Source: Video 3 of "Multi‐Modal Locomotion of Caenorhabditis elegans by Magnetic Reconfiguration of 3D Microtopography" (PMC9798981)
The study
The authors place living C. elegans in buffer on arrays of magnetic micropillars, change the pillars' arrangement with an external magnetic field, and analyse how the worms move among them. The worms are not operated on or drugged.

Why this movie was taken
It covers one of two pillar designs, in which iron particles are aligned horizontally in the silicone (PDMS) pillars so that they can twist in a field. The worm is apparently an adult wild type (about 1 mm long, 40-60 µm wide); the caption does not state genotype. Top-view video microscopy, no fluorescence. After a title card, three panels show fields of 0.2, 0.4 and 0.6 T (left to right); the arrow marked B gives field direction. Dark shapes are pillars, about 350 µm tall, with upright gaps of about 50 µm (y) and 210 µm (x). The worm is transparent, so the authors drew a white curved arrow with a blue head over it; dotted lines appear to be its drawn path. Movement names, speeds and 'Goal' are also authors' labels. Real time; each panel has its own clock, apparently seconds:milliseconds. Scale bars 200 µm.

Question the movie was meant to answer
How does a worm move through the pillar array at each magnetic field strength?

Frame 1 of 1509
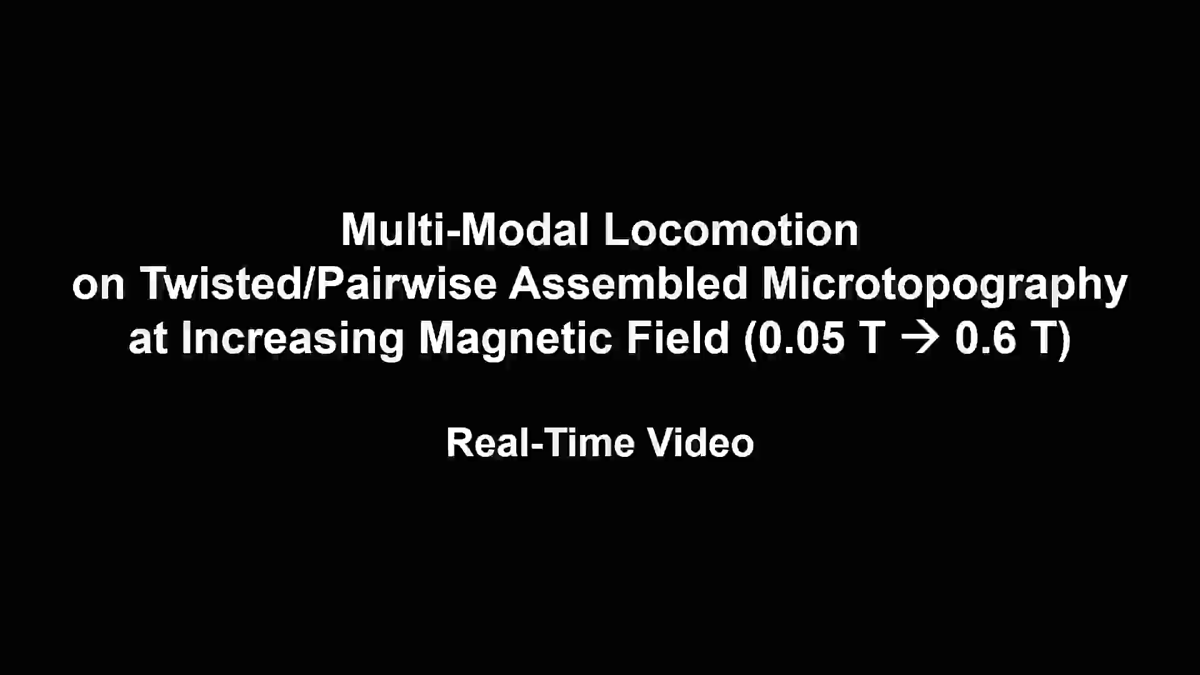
The system is a living *C. elegans*, apparently a wild-type adult, moving through buffer among magnetic silicone pillars. From other work, the worm moves by bending: cholinergic motor neurons contract body-wall muscle on one side while GABAergic neurons relax the other, against a pressurised body and elastic cuticle. Stretch-sensitive feedback helps pass each bend from head to tail during forward movement, and command interneurons switch the wave's direction for reversals. In open fluid, worms thrash with long, fast bends of about 2 Hz; against greater resistance they make slower, tighter bends. Solid posts can give the body something to push against, while touch receptor neurons report contact.

The experiment changes the surroundings and leaves the worm undrugged. The upright gaps, about 50 µm one way and 210 µm the other, are near body width in one direction and roomy in the other, so twisting or pairing the pillars should change where the body fits and what it can push on. A changed gait would most simply reflect this geometry, though a direct effect of the field on the worm cannot be excluded in advance.

No worm or pillar is visible yet, so its behavioural state is unknown; the title card only announces several movement modes, a rising field (0.05 to 0.6 T) and real-time playback.

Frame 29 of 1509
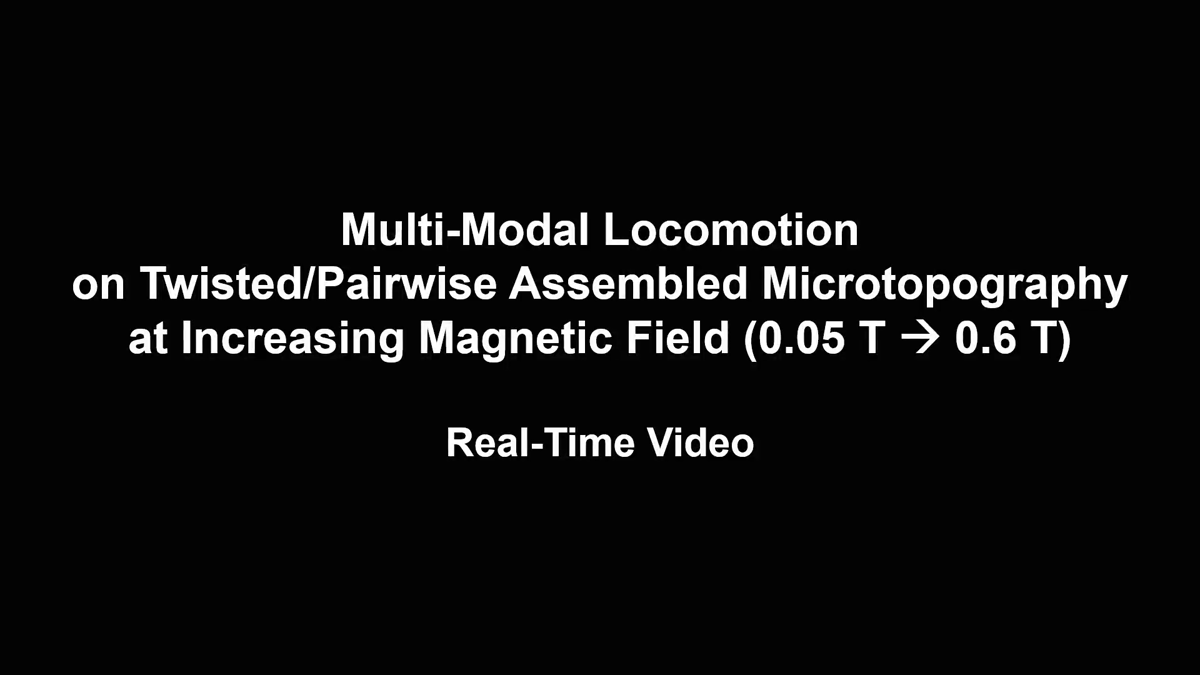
The worm and the pillars are still out of view, because the title card is unchanged, so this interval says nothing about gait, body posture or the worm's response to the field. The worm's starting behaviour stays unknown, and nothing here supports or weakens the idea that pillar geometry, rather than the field itself, shapes how it moves.

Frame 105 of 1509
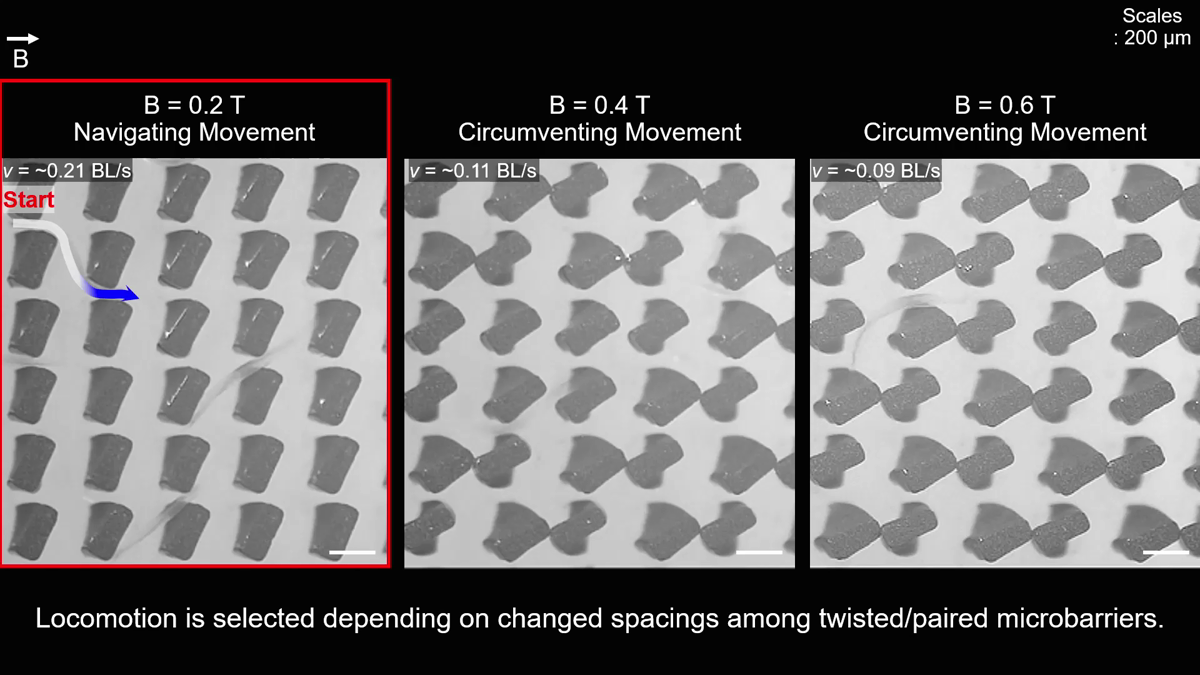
The worm at 0.2 T is already threaded through the lattice in an S-bend: the authors' overlay puts its body along one row gap, down between two pillars, and head-first into the next row gap. The pillars here are twisted but still separate, leaving connected channels. The worm probably makes such a shape by contracting muscle on opposite sides in successive body regions, with neighbouring pillars able to take the sideways push and turn it into thrust.

At 0.4 and 0.6 T, most neighbouring pillars touch, closing those passages and leaving wider openings between pairs. A faint body in the 0.6 T array, probably a worm, curves round the end of a pair, fitting a detour. The authors' speeds fall from about 0.21 to 0.11 and 0.09 body lengths per second, perhaps because detours cost net progress or grip is poorer. Field and geometry change together, so a direct field effect remains possible. One view per array cannot yet show wave speed or direction.

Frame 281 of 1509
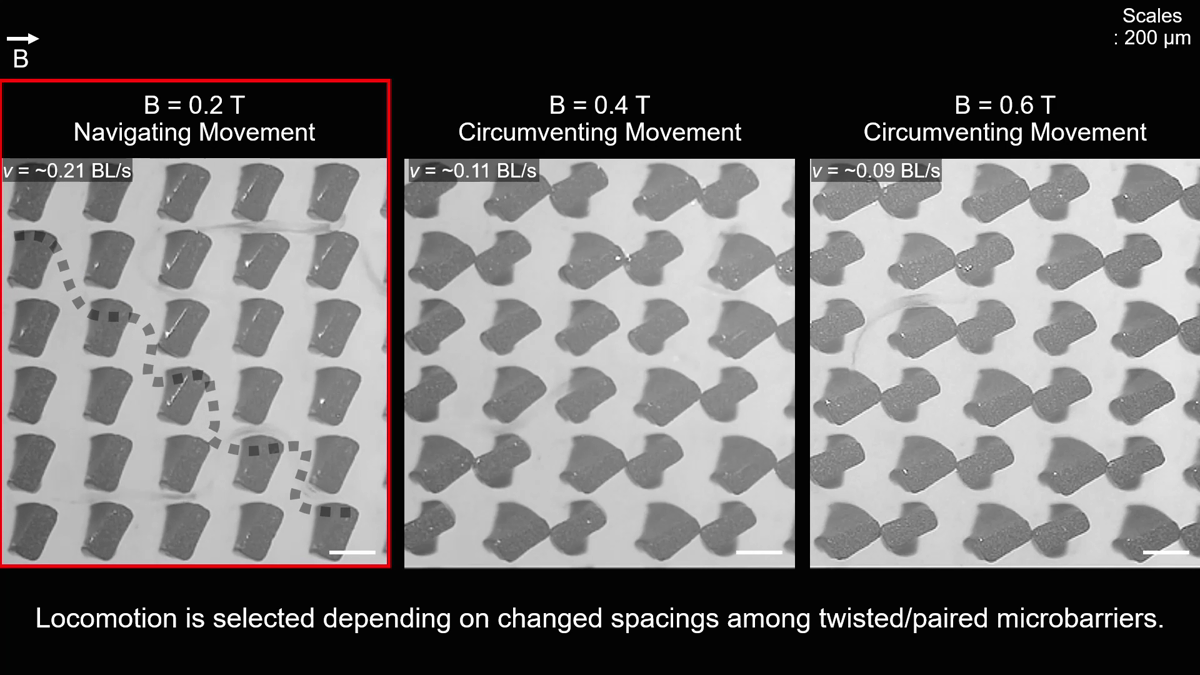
At 0.2 T, the tracked worm makes sustained forward progress by weaving diagonally through the separate pillars. Its faint body runs along the row gaps, turns down between pillars and enters the next row, advancing about one column and one row per step at a fairly even pace, with no visible reversal. Each step needs a pair of opposite bends, so alternating body-wall contractions are probably matched to the lattice spacing. Stretch feedback and pillar contact could both help, and pillars flanking the bends could limit sideways slip. The body stays close to the drawn path, but that path is laid out in advance and is not independent evidence of progress.

Another worm in this array lies almost straight along a row gap, then appears to bend down around a pillar. The twisted lattice therefore permits weaving but does not force it at every position.

The 0.4 and 0.6 T views are held still, so the unchanged body at 0.6 T does not show a paused worm.

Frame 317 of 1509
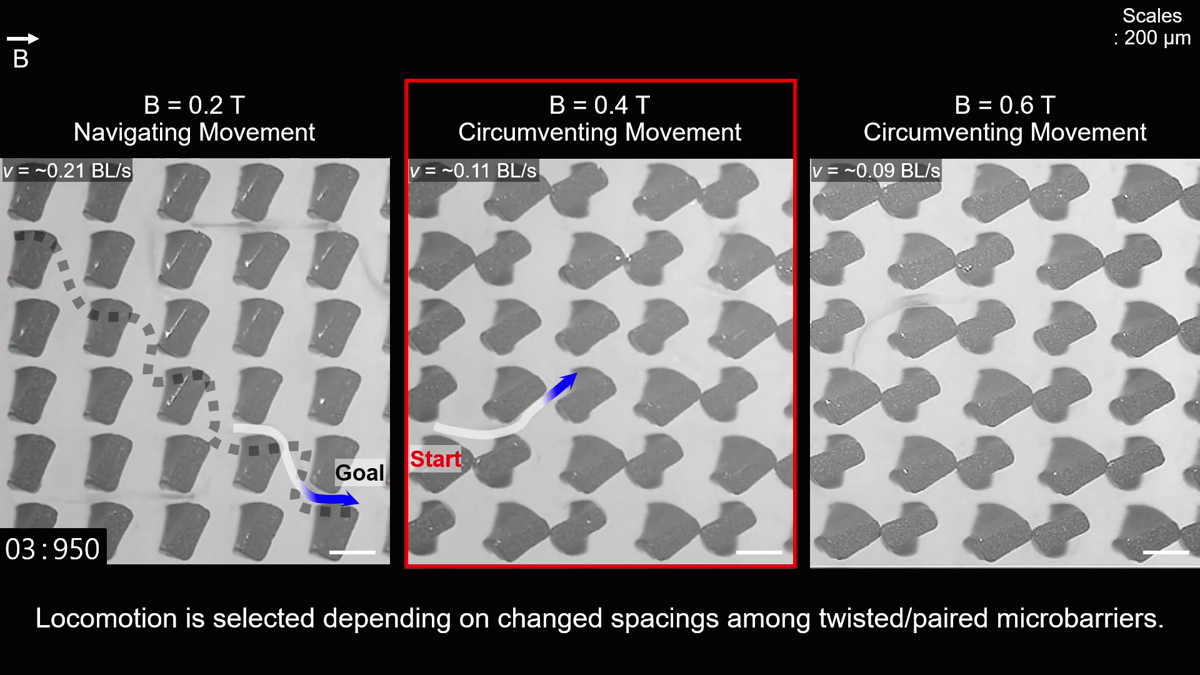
The 0.2 T worm finishes its run still weaving. Its overlaid body again lies along one row gap, drops between two pillars and turns head-first into the next, the same S-bend it had at the start. Recovering this posture several lattice steps later fits a body wave matched to the pillar spacing, with each segment following the bend ahead of it. The run ends at 3.95 s with no visible reversal. The worm's later stillness is a held picture, not a pause in behaviour.

The 0.4 T worm is now introduced at its start, with a shallower posture: its rear lies along a row gap and its head angles up between two neighbouring pillars. Pairing looks incomplete here, so the head may be entering or probing a remaining gap, perhaps guided by touch. Only a starting posture is shown, so neither a detour nor a slower wave can be judged yet.

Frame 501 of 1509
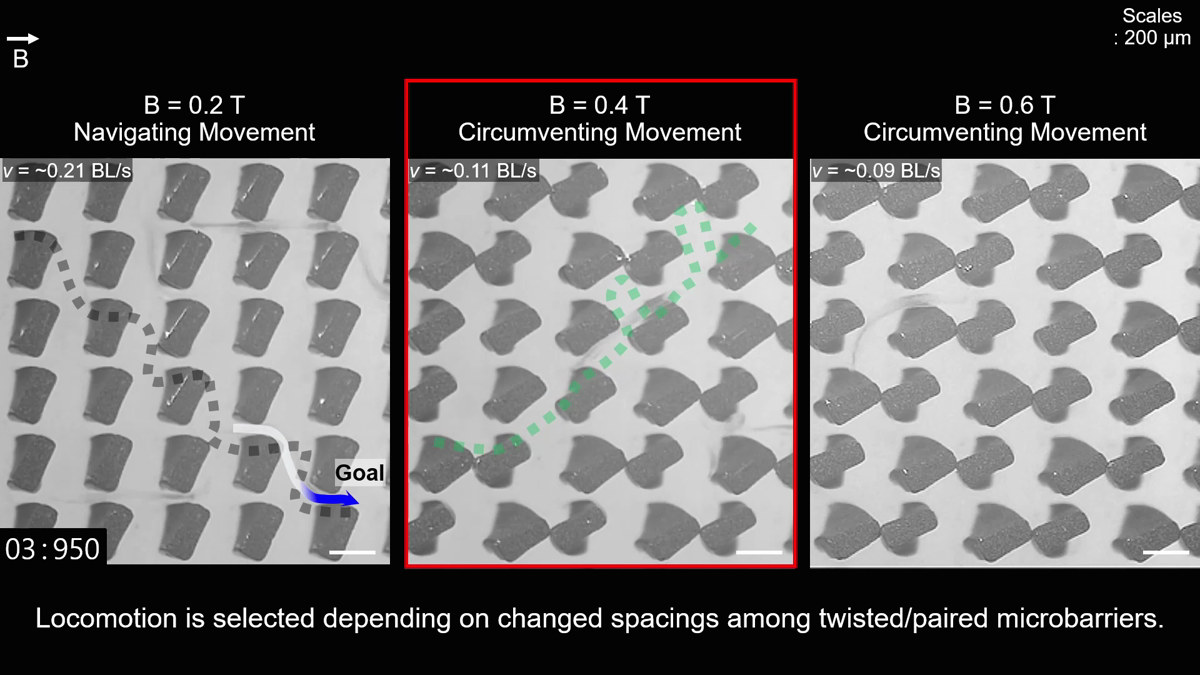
At 0.4 T, the worm threads diagonally between pillars that have not paired, then meets a closed passage and has to turn aside. In under 2 s its front end comes through a gap between two separate pillars. It then bends up to the point where two pillars of the next row have joined, and stays there for about 1 s while specks at that junction jostle, so it is probably pressing on the closed junction. The front end then draws back and swings out along the row gap, and the faint body ends stretched nearly straight through the unpaired gap behind it.

Progress is therefore uneven partly because the worm explores a route that the paired pillars have shut. Touch neurons in the head could report the contact, and a head bend or a short reversal could free it; the rear is too faint to show which. The first sharp doubling-back in the drawn route matches this excursion.

A second worm enters near the far side and curves down past the pillars, so incomplete pairing does not impose one posture.

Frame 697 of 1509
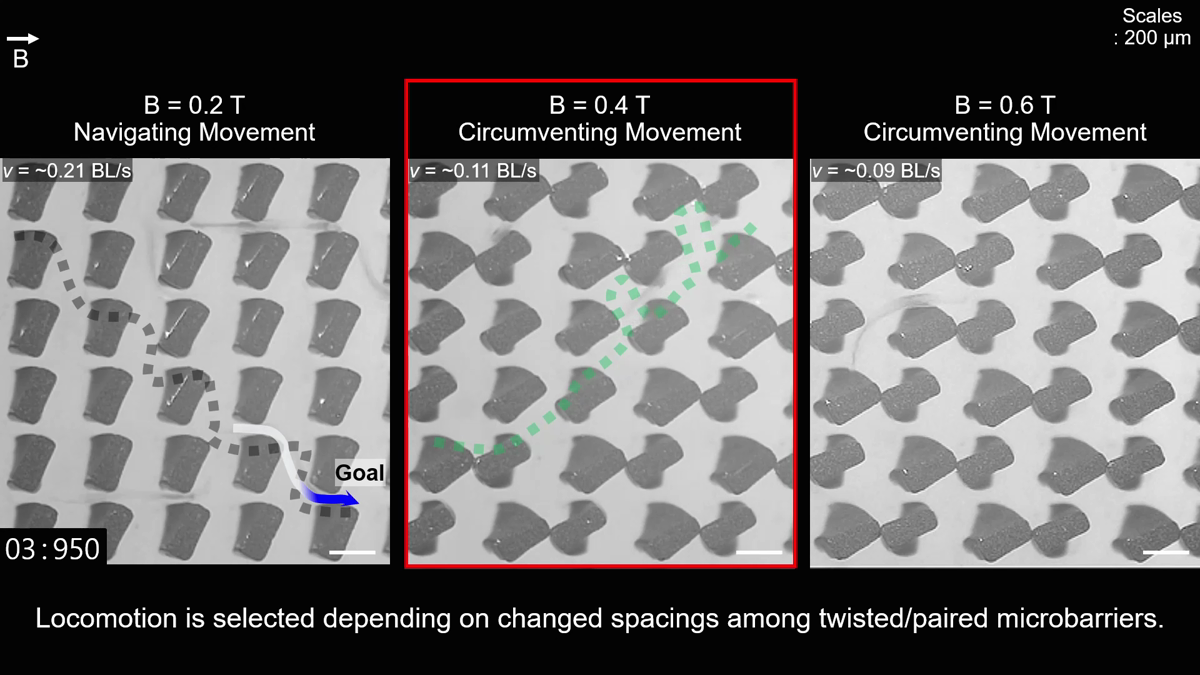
At 0.4 T, the worm first almost stops, then searches the opening ahead with its front end while its rear stays in the unpaired gap. For about 1.5 s the body lies nearly straight and nearly still through the gap, while another worm keeps moving close by. Its body then shifts forward and the front end begins wide sweeps: up to the closed junction of the next pair, across to the pillar on the other side of the opening, back again, and to the same junction twice more, with 1-2 s between visits. The rear hardly advances.

After the brief pause, body-wall muscle is clearly driving large bends, so the stall is not simple quiescence. The worm probably keeps probing a passage that pairing has shut, with touch steering each new sweep; in the wide opening the front part may also have too little to brace against, so its strokes do not pull the rear through. A short reversal in some sweeps cannot be excluded.

The lower reported speed therefore comes at least partly from lost forward progress, not necessarily from a slower body wave. Faint bodies also appear briefly farther along and near the opposite edge, probably other worms.

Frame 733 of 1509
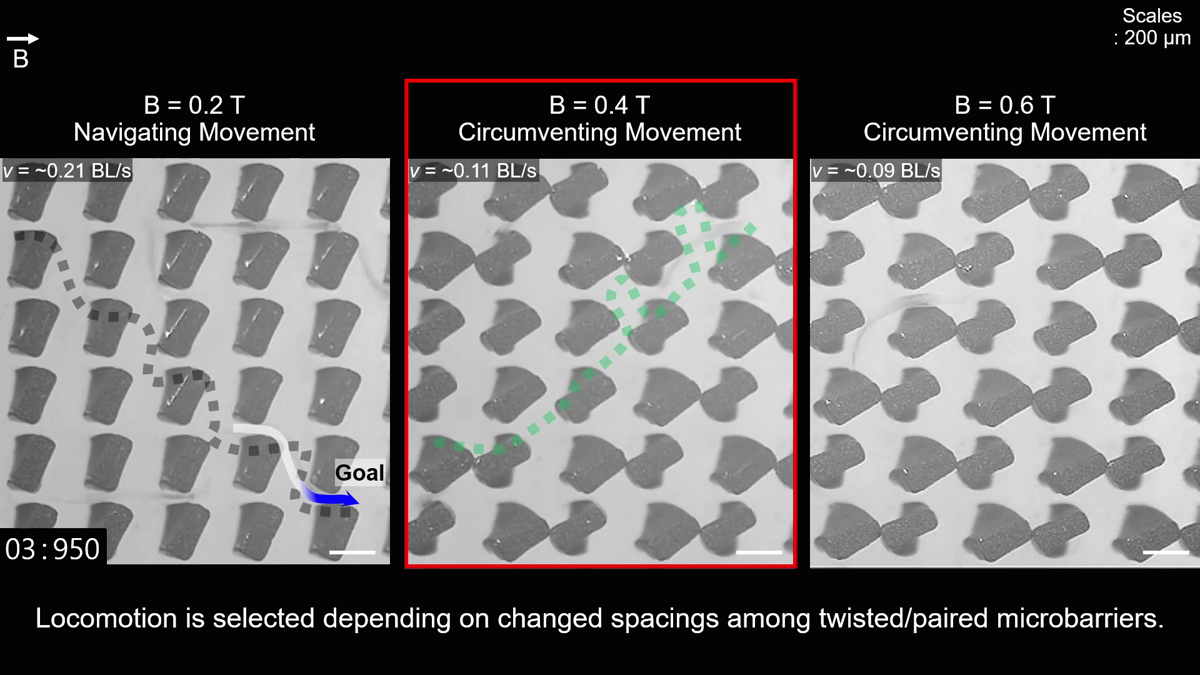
At 0.4 T, the worm at last pulls its rear out of the unpaired gap and moves on through the wider opening. Its front end leaves the closed junction of the upper pair and slides along the flank of that pair's outer pillar, bends briefly up round the pillar's far side, then swings back into the row gap. The rear stays in the unpaired gap through most of this and comes clear only in the last fraction of a second, when the whole body forms a shallow arc heading outward. The stall was therefore temporary.

The worm goes round the joined pair by following its outline, which probably gives the front bends something to push on and lets the body wave draw the rear forward. Touch along the flank may guide it. Because the front moves on while the rear waits, body parts near the gap do not mean the worm has stepped back, and no clear reversal is visible here. Lingering along the upper pair fits the drawn doubling-back there, which records a rejected route.

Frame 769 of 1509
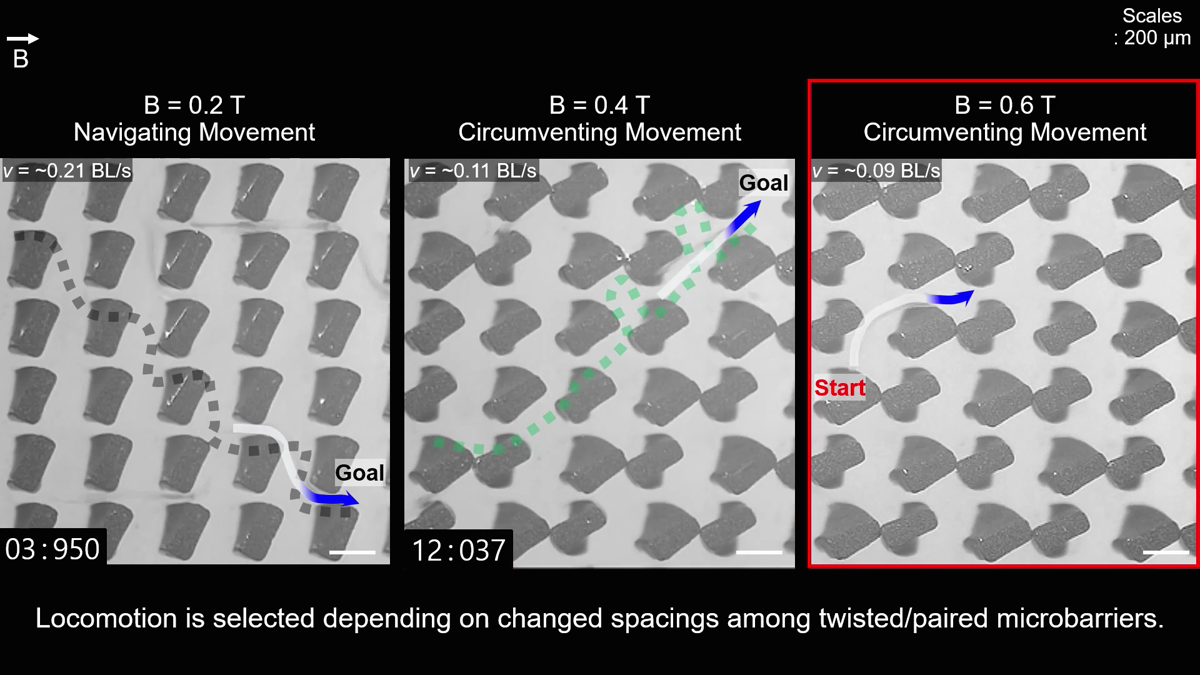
The 0.4 T worm ends its run heading out through the opening between two pillar pairs, with its body almost unbent. The authors' overlay draws it straight and head-outward, though the faint body beside it keeps a shallow arc. So it ends in forward movement by their labelling, without the tight S-bend that the 0.2 T worm recovered in its lattice. Its clock stops at 12.04 s against 3.95 s at 0.2 T, for drawn routes of broadly similar span. This fits the stall and uneven headway costing time, but one worm per field cannot separate geometry from individual variation. Its later stillness is a held picture.

The faint body at 0.6 T is now confirmed as the tracked worm. It starts in one broad C-bend round the end of a pillar pair, with its head in the row gap between that pair and the next. Muscle along one side is probably shortened over much of its length, perhaps guided by contact with the pillar. It has not yet moved, so its gait is still unknown.

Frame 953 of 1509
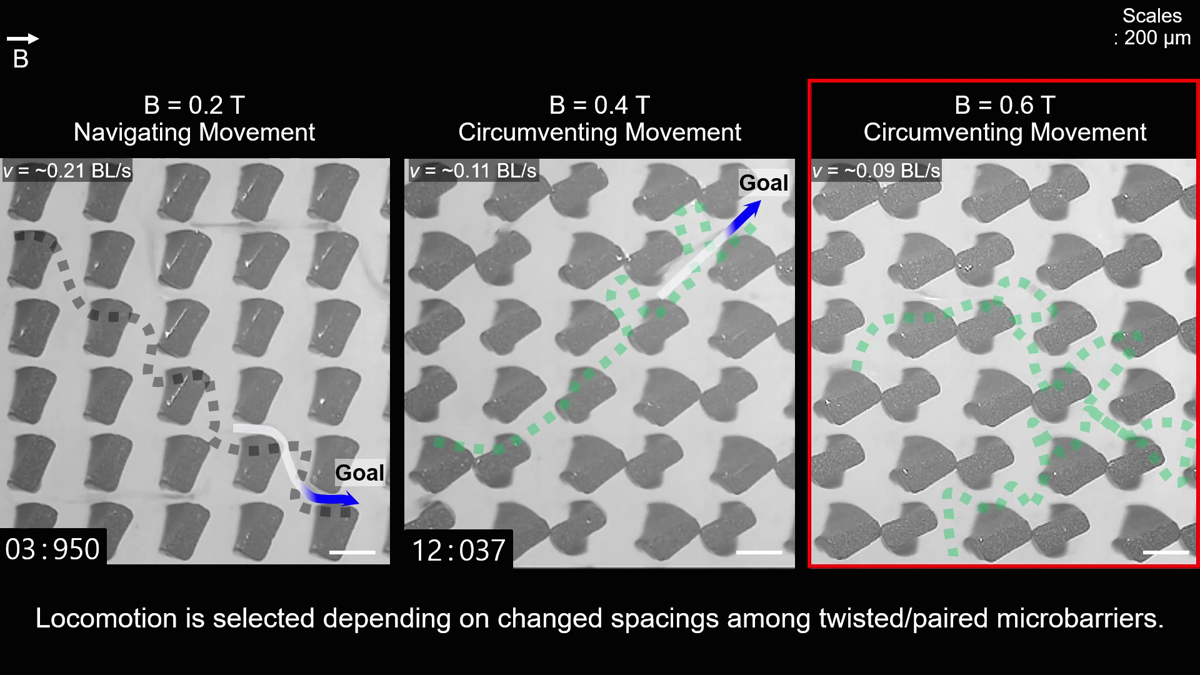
The 0.6 T worm leaves its starting C-bend and moves into the row gap, following the long flank of the pillar pair instead of crossing between its two pillars. Its body straightens as the rear comes off the pair's end, and within about 1.5 s the front end reaches the pair's far end. The joined pillars probably act as a wall that deflects the worm into the channel. At that far end its head bends up towards the gap in the row above and comes back down, at least twice, as if sampling another way out.

The worm then nearly stops. For about 1 s it lies almost straight along the row gap with little change in outline, before its front end begins to move again. A short pause fits this better than vigorous bending that slips, although weak movements of a faint body could be missed. *C. elegans* pauses spontaneously, and contact along both flanks could also contribute; the movie does not separate these. The looping route ahead was drawn in advance, so it does not show that the worm has turned yet. Other worms move near its starting point and in the far corner.

